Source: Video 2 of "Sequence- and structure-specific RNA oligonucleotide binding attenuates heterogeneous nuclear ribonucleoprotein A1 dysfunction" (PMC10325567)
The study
The authors use a blue-light optogenetic system in cultured human HEK293T cells to control self-association of hnRNPA1 (A1), and test what added RNAs and short RNA oligonucleotides do to it and to the cell.

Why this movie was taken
It is the transfection control. Cells express OptoA1, which is wild-type A1 fused to the light-responsive protein Cry2PHR and to mCherry. They received only the transfection reagent RNAiMAX, without RNA; RNA-treated cells are compared with this condition. The single grey channel is mCherry, so brightness reports OptoA1. Live cells, inverted fluorescence microscope, 40x oil objective, one panel. Blue light (465 nm) was on throughout except for 30 s pauses for imaging every 5 min. Printed clock 0 to 240 min; 25 frames, so probably about 10 min apart. Scale bar 10 µm.

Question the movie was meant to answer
In cells given transfection reagent alone, does the distribution of OptoA1 change during blue-light stimulation, and if so when and where?

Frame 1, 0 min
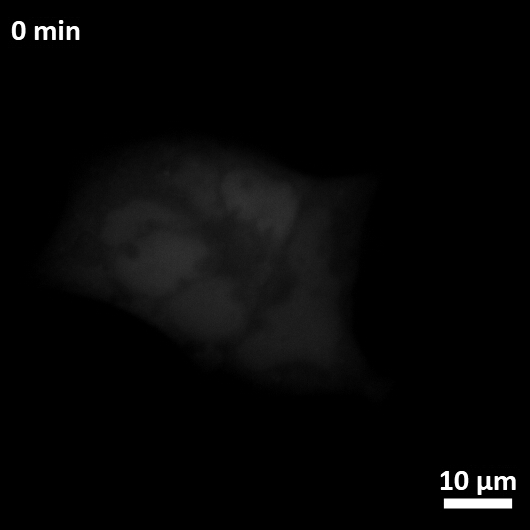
HnRNPA1 is an abundant RNA-binding protein that packages nascent transcripts and guides splicing. It is known to shuttle, but its M9 signal and transportin return it to the nucleus, so most of it sits there. Two RNA-recognition motifs bind RNA, and a flexible, glycine-rich C-terminal domain makes weak, multivalent contacts that let A1 condense and, in disease, aggregate. In OptoA1, blue light drives the Cry2PHR portion to oligomerise, which raises the local valency of A1 and pushes it toward self-association. The experiment asks whether these HEK293T cells, given RNAiMAX without RNA, keep OptoA1 soluble under that push or let it cluster, and in which compartment.

At the start OptoA1 is dispersed. A tight group of several adjoining cells holds it as a smooth haze, moderately enriched in rounded to irregular nuclei, with clear signal in the cytoplasm too. Small dark spots inside some nuclei are probably nucleoli, which exclude the protein; larger dim areas between nuclei may be organelle-rich or thinner cytoplasm. Expression is low and differs between cells, the nucleus at the upper edge being brightest. I see no convincing clusters, so the protein appears mostly soluble, although oligomers too small to resolve could already exist.

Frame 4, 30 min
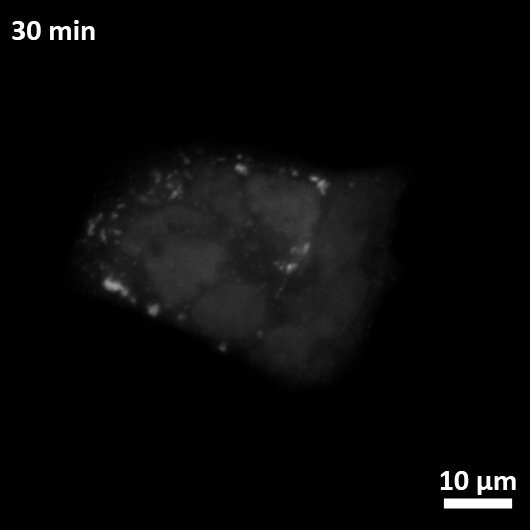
OptoA1 is condensing into clusters in the cytoplasm while the nuclear pool stays smooth. After 10 min of blue light the cytoplasm is at most faintly grainy. By 20 min it holds many fine puncta, and by 30 min some have become much brighter, including irregular patches a few micrometres long. This lag and then rapid growth fits Cry2 oligomers seeding A1 contacts, with the seeds recruiting soluble protein and probably sticking together. The haze around the clusters does not dim: it rises slightly, as does the nuclear signal, and clusters still hold only a few per cent of the total. OptoA1 is therefore not yet visibly depleted, probably because the cells are still making it. The ragged outlines suggest small clusters that adhere without fully fusing.

Clusters concentrate near cell margins and along a cell-cell border, perhaps through membrane association. The right-hand cell has only faint ones, perhaps because its expression is lower; its nuclear signal was weaker at the start. Nuclei hold more OptoA1 than cytoplasm yet show no clear clusters, so concentration alone cannot explain the location. In earlier work with this construct nuclear OptoA1 also stayed diffuse, whereas the A1 prion-like domain without its RNA-recognition motifs clustered quickly in nuclei (PMC7998649), so RNA binding probably keeps the nuclear pool dispersed.

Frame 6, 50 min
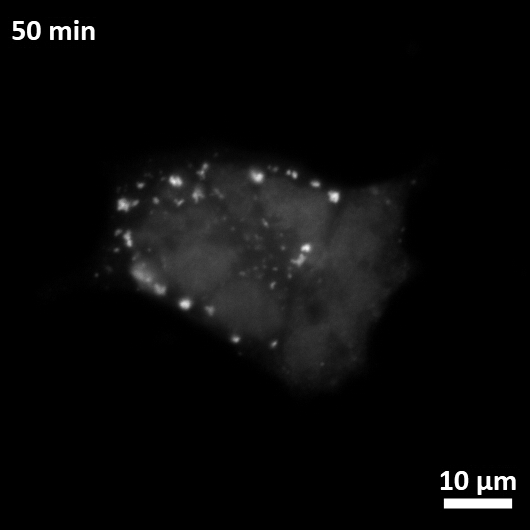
OptoA1 clusters are now coarsening: scattered cytoplasmic puncta and ragged patches gather into brighter, more compact bodies 1-2 µm across, mostly along cell margins. Near the left end, loose groups of specks consolidate by 40-50 min, probably by collision and adhesion while soluble OptoA1 keeps joining. Several bodies look rounder, but others stay knobbly or paired, so slow fusion and compaction of sticky, gel-like clusters both remain possible. New fine puncta also appear in cytoplasm between the nuclei, so clustering is spreading there. The right-hand cell has a slowly growing number of faint ones, and nuclei remain free of clear clusters.

The diffuse OptoA1 pool grows rather than shrinks. Between 30 and 50 min the haze brightens by about a quarter to a third in a nucleus and in the cytoplasm between the nuclei, and the summed signal rises by about a fifth. The cells are probably still synthesising OptoA1 after transient transfection, which would supply clusters without depleting the haze; changing thickness or focus could add a little. Meanwhile the left margin retreats by 4-5 µm and leaves a thin trailing process, while the right margin advances by about 3 µm. The group's area falls only about 4%, so the cells are mainly shifting sideways, partly through stage drift, and crowding of the clusters by contraction is unlikely to be the main cause of coarsening.

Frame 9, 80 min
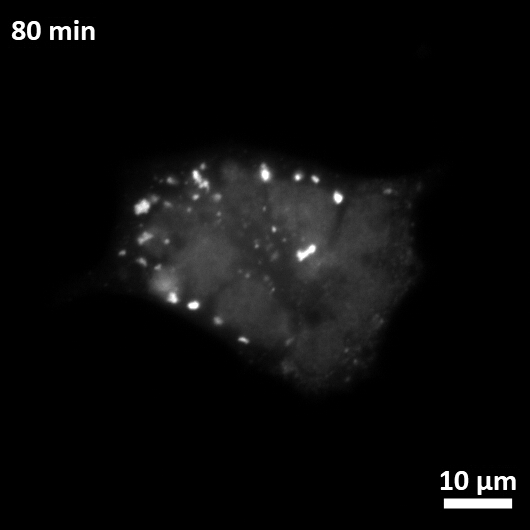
OptoA1 clustering has moved from rapid formation to slow coarsening, with existing bodies sticking together and brightening. The share of signal in clusters levels off at roughly 8% (a minimum, since the brightest bodies saturate), although total OptoA1 is still rising. The clearest case lies near the border with the right-hand cell: two bodies, distinct at 60 min, lie close together at 70 min and form one bright, dumbbell-shaped body just under 4 µm long by 80 min. It has not rounded up, and the clusters at the left end stay lobed while changing arrangement, which favours gel-like adhesion over liquid fusion. One frame after contact is too early to exclude slow relaxation, however. Fine puncta persist between the nuclei, so coarsening is incomplete.

The right-hand cell's faint puncta, a few of which were already there at 30 min, have multiplied steadily and are now obvious along its outer margin and lower end. This slow rise fits a less concentrated cytoplasmic pool that nucleates as OptoA1 accumulates, although a focus change could help reveal them. Nuclei keep their smooth OptoA1 signal without clear clusters, although that signal has itself grown by about half to two-thirds since the start in the nuclei that stay in clear view. Even 80 min of stimulation has not overcome whatever keeps the nuclear pool dispersed.

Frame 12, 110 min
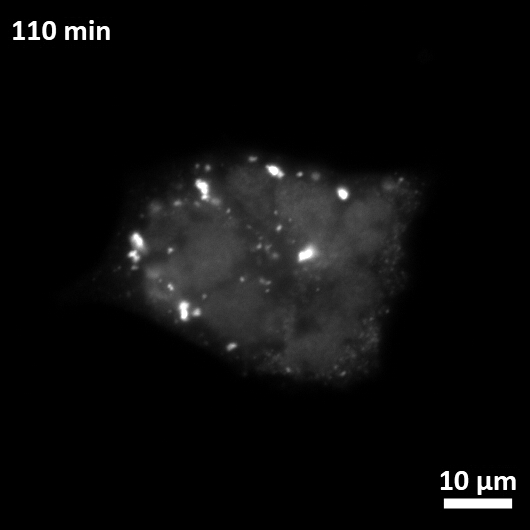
OptoA1 clusters keep coarsening by adhesion, and the large ones now show how slowly they relax. The dumbbell near the right-hand cell loses its waist by 90 min and stays rod-like at 100 min. At 110 min it looks shorter and wedge-shaped, though still not round; tilting out of focus could explain part of that shortening. Along the lower left margin, separate bodies gather into one lobed body by 100 min that is still bilobed at 110 min. At the left end, a large body moves along the margin to sit beside smaller ones. Reshaping over tens of minutes suggests a very viscous or gel-like material, rather than a freely flowing liquid or a wholly rigid solid.

The right-hand cell gains many more fine puncta along its outer margin and lower end, so nucleation continues there, but they stay small, probably limited by supply or by few encounters. Nuclear OptoA1 remains smooth, so clustering is still confined to the cytoplasm.

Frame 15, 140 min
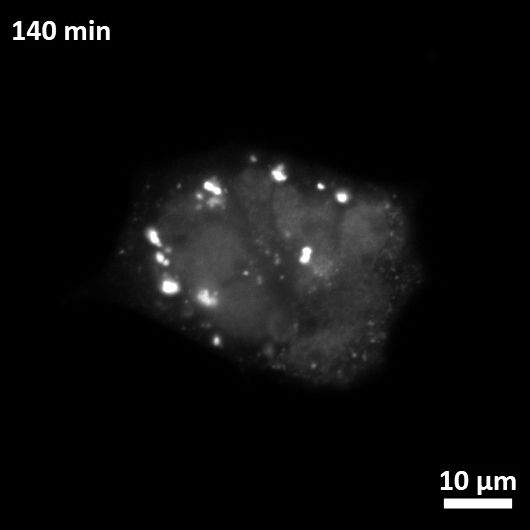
OptoA1 clusters are rearranging more than growing, and the large ones behave as sticky bodies that reshape only slowly. The rod near the right-hand cell is two-lobed again by 120 min, and by 140 min it has turned by about 40 degrees with its waist intact. It is also shorter, about 3.0 µm against 3.5 µm at 110 min and 3.8 µm when it formed, with little change in width. Its two parts have thus probably compacted somewhat without merging, though tilt and focus affect the exact length. A gel-like or more solid material is favoured over a freely flowing liquid. The upper-left body changes from compact to a loose group of pieces, then to a short rod beside a hazier patch, as if its parts adhere without blending.

Several large clusters at the left end and lower left shift inward by about 2-4 µm, leaving fine puncta outside them. Cell-shape change or motor-driven transport could carry them. The bright lower-left body at 140 min replaces a broad hazy ring, so it is probably a cluster entering focus, not sudden assembly. The right-hand cell's puncta stay small, and nuclear OptoA1 remains smooth.

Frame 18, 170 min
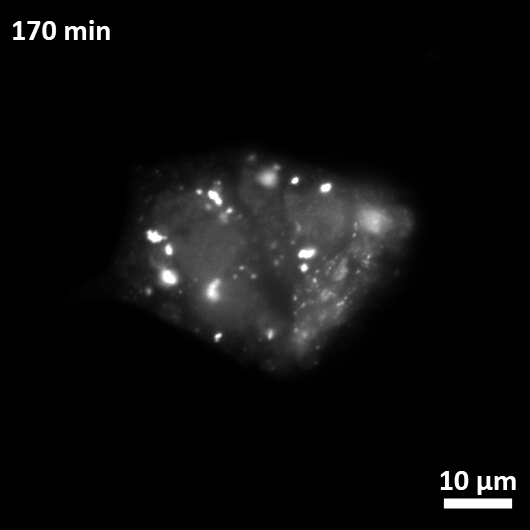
The right-hand cell abruptly contracts, and its many small OptoA1 clusters are crowded together. Its outer margin holds until 160 min, then by 170 min its lower right side has drawn in by roughly 5-8 µm, while its neighbours largely keep their outlines. Puncta that lined this margin now lie in short rows and hazy patches across the shrunken cell body. The brighter haze there probably reflects thickening more than new condensation, since the group's summed OptoA1 signal rises only about 3%. The upper right nuclear region has brightened clearly by 160 min, perhaps as the cell thickens before contracting. It then becomes a compact, blurred bright mass, perhaps a nucleus squeezed upward or condensing, or a rounded lobe of cell. Loss of adhesion, stress, early death or mitotic rounding could each explain this; one frame cannot decide.

Elsewhere clusters only rearrange. The dumbbell turns nearly crosswise but keeps its 3 µm length, supporting a gel-like or solid body, and a smaller cluster sharpens beside it without merging. A small punctum also sharpens at 160 min beside or over the neighbouring right nucleus and blurs by 170 min; it may lie above or below the nucleus. Nuclear OptoA1 otherwise remains smooth.

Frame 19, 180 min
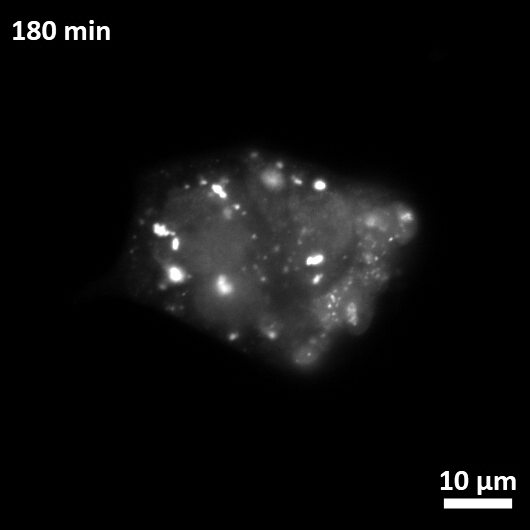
The right-hand cell stops contracting as one sheet and breaks up its outline into rounded lobes, which looks like blebbing. Smooth bulges about 3-5 µm wide now project at its upper right, lower right and bottom, with its outer edge indented between them. In blebbing cells, actomyosin pressure pushes out membrane that has come loose from the cortex. OptoA1 clusters are carried into these lobes or crowded at their bases, so the brighter patches probably reflect repacking more than new assembly. Mitotic rounding now seems less likely than stress or early death, though blebs can be reversible and no death marker is present. The bright upper right mass dims and breaks up, which weakens my suggestion of a condensing nucleus; a thick, out-of-focus lobe fits better.

The neighbours do not visibly respond. Their large clusters shift about 1-1.5 µm toward the shrinking cell, but a background speck outside the cells moves about 1 µm the same way, so most of this is stage drift rather than pulling through shared contacts. The dumbbell keeps its elongated form, and nuclear OptoA1 stays smooth apart from the small blurred spot over the right nucleus.

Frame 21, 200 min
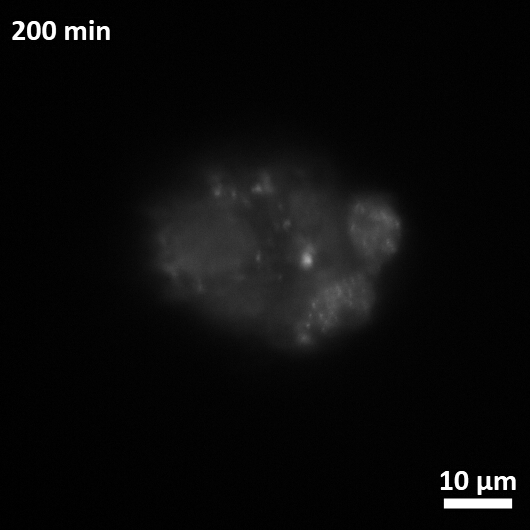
The right-hand cell keeps blebbing and rounding, while the neighbours' OptoA1 clusters have probably dropped out of view rather than dissolved. By 190 min the bulge at its lower right has shrunk around a compact group of clusters and the lowest bulge has become a haze, so the lobes remodel within 10 min, as expected of active blebs. By 200 min two larger rounded lobes, about 8-12 µm across and packed with fine puncta, stand out against the dimmer neighbours. This favours continuing stress or early death, still without proof.

Until 190 min the neighbours' large clusters persist. At the left end two bodies touch end to end, as they also did at 150 min before parting, so contact there need not mean lasting adhesion or fusion. At 200 min most clusters blur or vanish and nuclear signal dims too, with no rise in diffuse OptoA1 as release would predict. The dumbbell is still the brightest body in view, blurred but elongated, and a few clusters near the upper margin also remain visible, so clusters are still there. A focal shift toward the taller, rounded cell fits best, perhaps with weaker illumination; nuclear clustering cannot be judged here.

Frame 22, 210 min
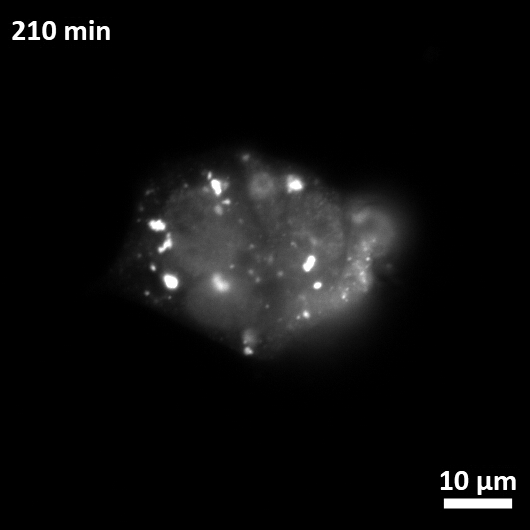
The neighbours' large OptoA1 clusters never dissolved. Most reappear at 210 min as bright as before and in much the same places along the left end, the upper margin and near the right-hand cell, which supports the focal-shift explanation. Dissolution and reassembly within 10 min into such similar bodies would be very unlikely. The dumbbell near the right-hand cell is still about 3 µm long, unchanged since 140 min, so whatever compaction followed its assembly has stopped; a smaller cluster beside it stays unmerged. The two left-end bodies that touched at 190 min are apart again, so they made contact without fusing. Both favour gel-like or solid material. Nuclear OptoA1 is visible again and mostly smooth after 3.5 h. A small blurred spot over the right nucleus also returns; it was sharp at 160 min and has since shifted relative to the dumbbell, so it is probably cytoplasmic material above or below the nucleus.

The two focal planes also show depth. An upper-margin cluster sharper at 200 min is probably the hazy ring now, so some clusters sit higher in the cells. The right-hand cell's upper lobe, crisp at 200 min, is now blurred, consistent with a rounded cell rising off the substrate. Its puncta remain small and crowded along its border; whether its blebs changed cannot be separated from focus.

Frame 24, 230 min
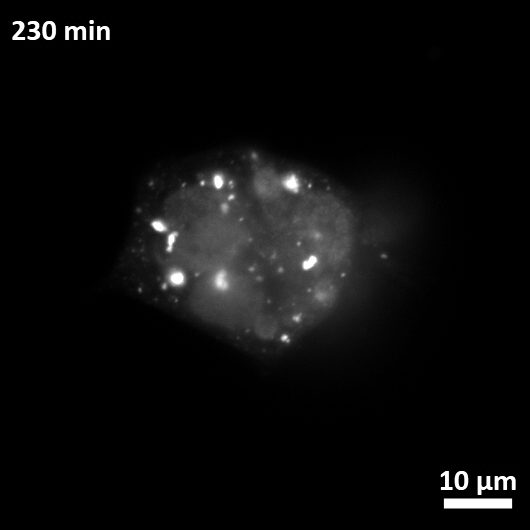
The right-hand cell is leaving the group, most likely by losing its hold and rounding upward. Its upper lobe and crowded OptoA1 puncta blur into a haze by 220 min, and little but a very faint glow and an isolated punctum remains by 230 min, when the summed signal also drops by about an eighth. The neighbours' clusters stay sharp, so a whole-field focal shift cannot explain this. Blurring before fading favours lift-off, but rupture and loss of soluble OptoA1 remain possible; either would fit the earlier stress. Where it lay, the neighbouring cell now shows a smooth, rounded margin, either newly exposed or spreading into the space.

In the neighbours, OptoA1 clusters persist and only rearrange. The dumbbell keeps its length and width, arguing against liquid-like relaxation. The small cluster beside it gives way to a hazy patch slightly farther out, so it probably left focus rather than merged. Nuclear OptoA1 remains largely smooth. The blurred spot over the right nucleus persists and could still be cytoplasmic material above or below it.

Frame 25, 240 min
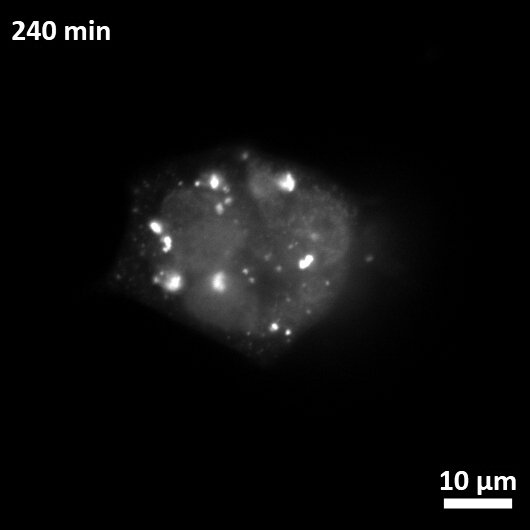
After four hours of blue light, the remaining cells hold OptoA1 in a few large, long-lived cytoplasmic clusters and many fine puncta, with no sign of renewed rapid assembly or dissolution. The dumbbell keeps both lobes, its 3 µm length and its orientation, and the two left-end bodies lie close together but separate, the lower one bent like a hook; both again favour gel-like or solid material. The lower-left body looks lobed and hazy again, probably from rotation or focus rather than fragmentation. Two small clusters at the lower right lie in new positions about 2 µm apart, so the smaller bodies remain mobile, though their identities are uncertain.

The departing cell's glow is nearly gone. Its isolated punctum moves toward the group by 1-2 µm, more than the stage drift, perhaps on a retracting remnant. Two smooth, rounded hazes at the neighbours' lower right fade, possibly transient surface lobes.

Nuclear OptoA1 stays largely diffuse, though about twice as bright as at the start in the left nucleus. The faint spot over the right nucleus persists; a small nuclear cluster cannot be excluded, but its earlier movement relative to nearby clusters makes material above or below the nucleus more likely. Thus RNAiMAX alone does not prevent cytoplasmic clustering, which began by 20 min.

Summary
HnRNPA1 shuttles between compartments but is mostly nuclear. Its RNA-binding domains and sticky, flexible C-terminal domain allow it to condense, and in OptoA1 light-driven Cry2 oligomerisation promotes this. At 0 min OptoA1 is diffuse in nuclei and cytoplasm. Fine cytoplasmic puncta are clear by 20 min and become bright, ragged clusters by 30 min, probably as seeds recruit soluble protein and stick together. From 40 to 80 min they coarsen into fewer, larger bodies, often near cell margins, and their share of the signal levels off at roughly 8%, a minimum because the brightest bodies saturate. The supply grows meanwhile: summed OptoA1 signal more than doubles by 170 min and the haze in the left nucleus doubles by 240 min, probably because the cells keep making the protein. The right-hand cell forms only small puncta, a few by 30 min and many by 80-110 min. Later, large clusters mostly move and rearrange. The dumbbell near that cell, formed by 80 min, shortens from about 3.8 to 3.0 µm by 140 min and then keeps its shape to 240 min. The right-hand cell contracts at 170 min, appears to bleb from 180 min and disappears from view by about 230 min, probably by lifting off. The neighbours' clusters blur at 200 min but return at 210 min, so they left focus rather than dissolved. Nuclear OptoA1 stays largely smooth.

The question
Yes: with RNAiMAX alone, OptoA1 redistributes from a diffuse state into cytoplasmic clusters. Comparing 0 min with 20-30 min shows the onset; 40-80 min shows coarsening, and 240 min shows that clusters last. The right-hand cell responds more slowly and with smaller puncta. Nuclei show no convincing clusters; a faint spot over the right nucleus, traceable from about 160 min, is probably cytoplasmic material above or below it. The movie answers when and where clearly for this one group of cells, except at 200 min, when focus is poor. The untreated movie of the same paper also shows cytoplasmic clusters, from about 30-50 min, beside smooth nuclei and with rising signal, so RNAiMAX is not needed for this pattern; one field of each cannot show whether it changes the timing. This movie alone cannot separate the roles of light and A1. In earlier work, OptoA1 did not cluster without blue light, and A1-mCherry lacking Cry2 did not cluster with it (PMC7998649).

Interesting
First, nuclei hold more diffuse OptoA1 than cytoplasm and keep brightening, yet clusters form outside them. The same was found before, while the A1 prion-like domain without its RNA-recognition motifs clustered rapidly in nuclei (PMC7998649). RNA binding therefore probably keeps nuclear A1 soluble. Lowering nuclear RNA, or using RNA-binding point mutants, would test it.

Second, clusters touch or adhere without rounding. The dumbbell compacts partly and then stops for 100 min, and two left-end bodies touch and part again. I am moderately confident they are gel-like or solid while the light is on, since focus and rotation alter apparent shape. They need not be irreversible: in earlier work about two-thirds of OptoA1 clustering was lost within an hour of darkness after 2 h of light (PMC7998649). FRAP, 3D imaging and switching off the light after 4 h would test this.

Third, the cell with many small puncta contracts and is lost, while neighbours with large clusters remain. Small assemblies might be more harmful, but light damage, prior stress or chance fit equally well, so confidence is low. In U2OS cells, prolonged blue light was moderately toxic even without an optogenetic protein (PMC6426440). Caspase and membrane-integrity reporters, followed in many cells with Cry2-mCherry and dark controls, would test whether cluster size predicts death.

